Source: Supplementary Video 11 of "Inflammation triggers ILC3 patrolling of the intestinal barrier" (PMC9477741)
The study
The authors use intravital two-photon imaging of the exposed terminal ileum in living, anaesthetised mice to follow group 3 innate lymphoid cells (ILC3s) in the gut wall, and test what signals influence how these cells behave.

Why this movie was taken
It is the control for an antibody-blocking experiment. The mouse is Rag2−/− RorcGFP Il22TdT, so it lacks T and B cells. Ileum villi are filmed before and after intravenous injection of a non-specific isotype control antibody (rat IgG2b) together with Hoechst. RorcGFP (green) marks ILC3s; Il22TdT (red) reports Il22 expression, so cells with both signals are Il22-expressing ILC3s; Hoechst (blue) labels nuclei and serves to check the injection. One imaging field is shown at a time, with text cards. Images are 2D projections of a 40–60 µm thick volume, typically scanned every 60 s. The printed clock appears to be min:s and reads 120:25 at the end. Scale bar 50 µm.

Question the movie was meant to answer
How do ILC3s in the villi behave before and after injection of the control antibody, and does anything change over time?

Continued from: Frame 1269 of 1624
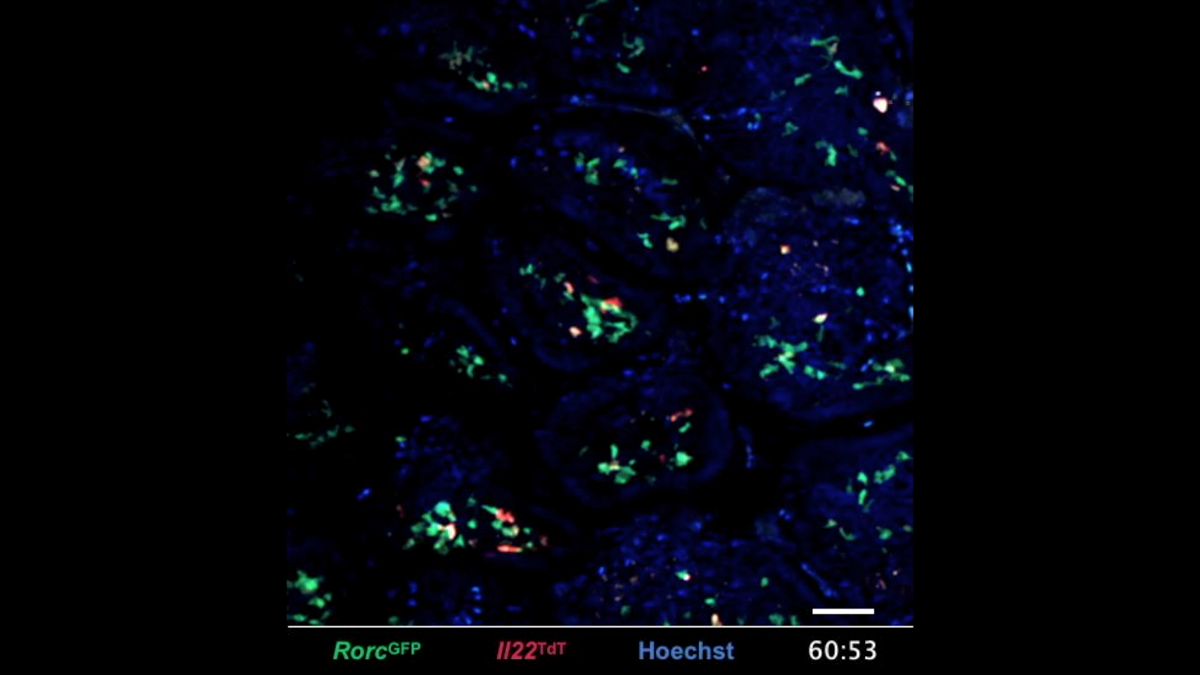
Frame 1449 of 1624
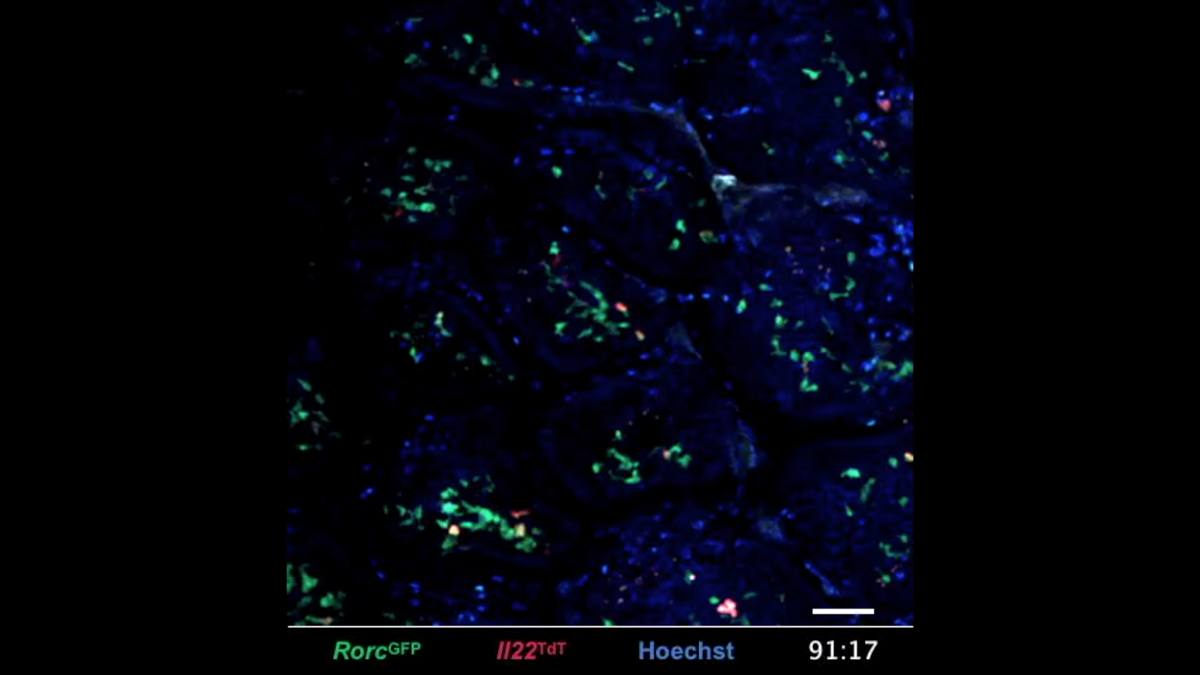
Into the second hour the ILC3s keep reorganising within their villi, so neither the control antibody nor a further half hour of imaging has stopped them. The central villus's tight cluster loosens into a band of elongated cells, and the group in the large right-hand villus spreads into separate cells, again showing that gatherings are temporary. At lower left, RorcGFP cells shift around a double-positive cell that holds its place throughout, so motility differs between neighbours; it could be an adherent ILC3 or an autofluorescent phagocyte. Crawling is slower here, about 1.5 µm/min against about 2 in the first-hour field, but that may be a property of these villi.

The Il22TdT signal fades: distinct bright cells fall from about 17 to about 6, and in the lower-left villus tomato drops by half while RorcGFP does not. Stable protein should not vanish so fast after Il22 is switched off, so bleaching by the laser is likelier; other work shows tdTomato is prone to it (PMC8775990). A very bright Il22TdT body, bright in the other channels too, enters the bottom villus from outside the field at about 86 min, as expected if cells beyond the scanned area kept their reporter. It is large for one ILC3, so it may be a pair or another leukocyte.

Material bright in several channels builds up from about 76 min where three villi meet, probably dye-laden mucus and shed cells, without obvious ILC3 recruitment.

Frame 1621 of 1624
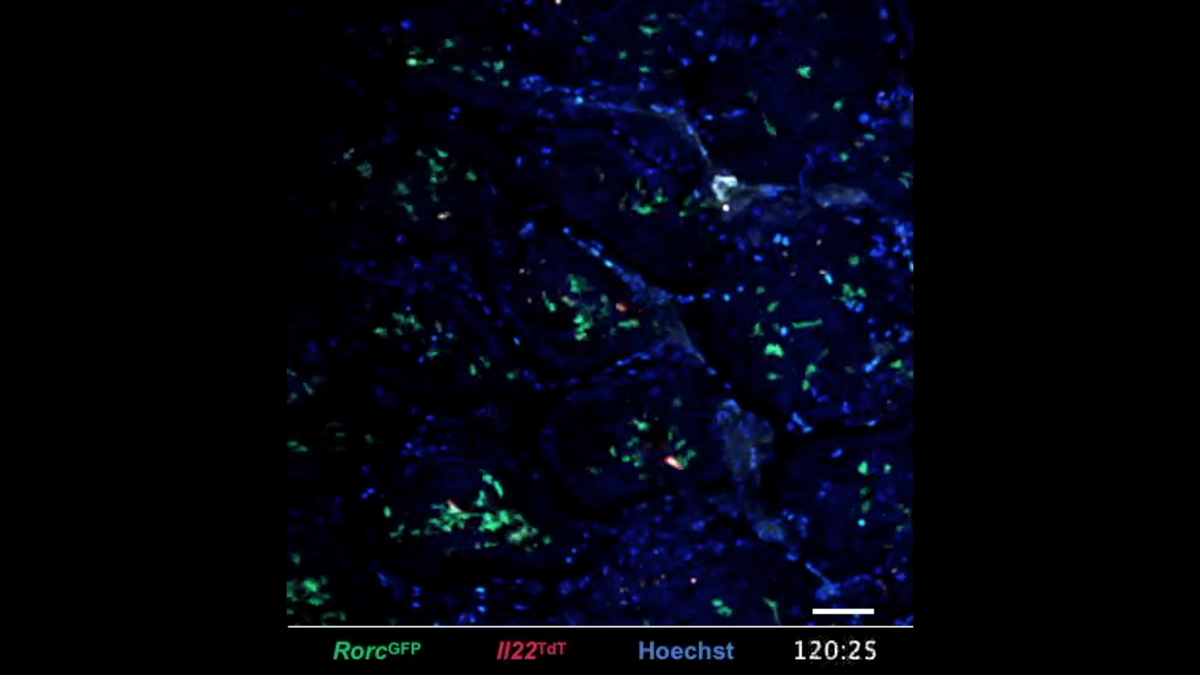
The ILC3s are still reorganising two hours into the recording, so neither control IgG nor prolonged imaging has arrested them. Tracked cells still average about 1.6 µm/min, no slower than at the start of this hour. In the large right-hand villus, RorcGFP cells gather into a ring about 35 µm wide by 101 min and disperse by 105 min, perhaps around a stromal or myeloid cell that is unlabelled here. In the central villus, one Il22TdT cell holds its place near the epithelium while neighbours rearrange, suggesting local retention, though others travel.

The bottom villus's very bright Il22TdT body turns back at about 96 min, covers roughly 50 µm in the next 10 min and crosses the field edge by about 109 min, so its signal is lost by exit, at about 5 µm/min. Elsewhere tomato keeps fading: in the lower-left villus it is down by about two thirds since 60:53 while RorcGFP stays bright, which again fits bleaching better than Il22 being switched off. The bright Il22TdT cell below the central villus appears in the last 5 min, too fast for new expression; arrival from another depth is likelier. A real fall or rise in Il22 therefore cannot be read from this hour.

Between 105 and 110 min, Hoechst-bright nuclei along the epithelium and luminal material become more prominent in several places, probably a depth shift, perhaps with shedding. Fewer, dimmer RorcGFP cells therefore do not show loss.

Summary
ILC3s patrol the lamina propria core of each villus, where from other work they sense myeloid cytokines and supply IL-22 to the epithelium. Before injection (0–38 min), RorcGFP cells crawled and changed shape within their own villi, with a minority carrying Il22TdT. After injection, Hoechst had already labelled nuclei at 00:00, confirming delivery of the dye but not antibody exposure around each cell. About a third fewer ILC3s were then visible, and they were more compact, probably because a shallower depth was sampled. They kept moving at about 2 µm/min: one patrolled about 30 µm out and back by 37 min, and an apparently single Il22TdT cell covered about 50 µm between about 45 and 58 min. The second hour shows different villi, starting with more Il22TdT cells. Clusters still loosened and re-formed, including a ring that gathered by 101 min and dispersed by 105 min, while Il22TdT faded steadily, probably by bleaching. No crossing between villi was clear. Luminal material built up between villi in all three recordings, beginning before injection.

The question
The movie answers this partly. ILC3s were motile within villi before injection (baseline frames to 457), in the first hour after control IgG (701–1021) and in the second (1269–1621), with no general arrest or collective migration. Median tracked speed was about 2.5 µm/min late in the baseline (tissue jitter included), 2.0–2.1 in the first hour and about 1.5 in the second; net displacement over about 6 min was roughly 7, 5–6 and 3–4 µm. The first step is small and coincides with a depth change. The second coincides with a change of field and does not deepen during that hour, so it cannot be assigned to antibody, time or local tissue. In the study's other isotype movie, which appears to keep one field, the same measure fell only modestly, from 7–8 to 5–6 µm. "Little effect" is therefore reasonable for the first hour, but modest slowing is not excluded. Replicate mice filmed in one field, with an uninjected long-imaging control, would settle it.

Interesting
1. ILC3s form temporary clusters, including the 35 µm ring at 101–105 min, and one lay against a probable phagocyte for a few minutes in the first hour. Hidden stromal or myeloid cells could be brief cytokine or adhesion hubs. I am fairly sure of the regrouping, but unsure of its cause. CX3CR1 or stromal reporters, with clustering compared against randomised tracks, would test this.

2. Il22TdT cells differ in movement: one travelled far, while another held its place near the epithelium. Il22 expression therefore probably does not itself dictate arrest. Their signal also fell in the second hour while RorcGFP persisted, yet a very bright body entered from outside the scanned field. I am fairly confident this is mostly tdTomato bleaching, so the movie cannot show whether Il22 expression changed. Scanning at lower power, or imaging an unscanned field at the end, would separate the two.

3. Luminal material accumulated from about 20 min of the baseline, again in the first hour, and from about 76 min in the later field, without obvious ILC3 recruitment. Because it began before injection, exposure of the gut is a likelier cause than IgG. I am confident of the accumulation, but not that it is damage, since depth also shifted. Viability dye, caspase-3 and mucin staining, with perfusion tracers, would distinguish mucus from epithelial shedding.

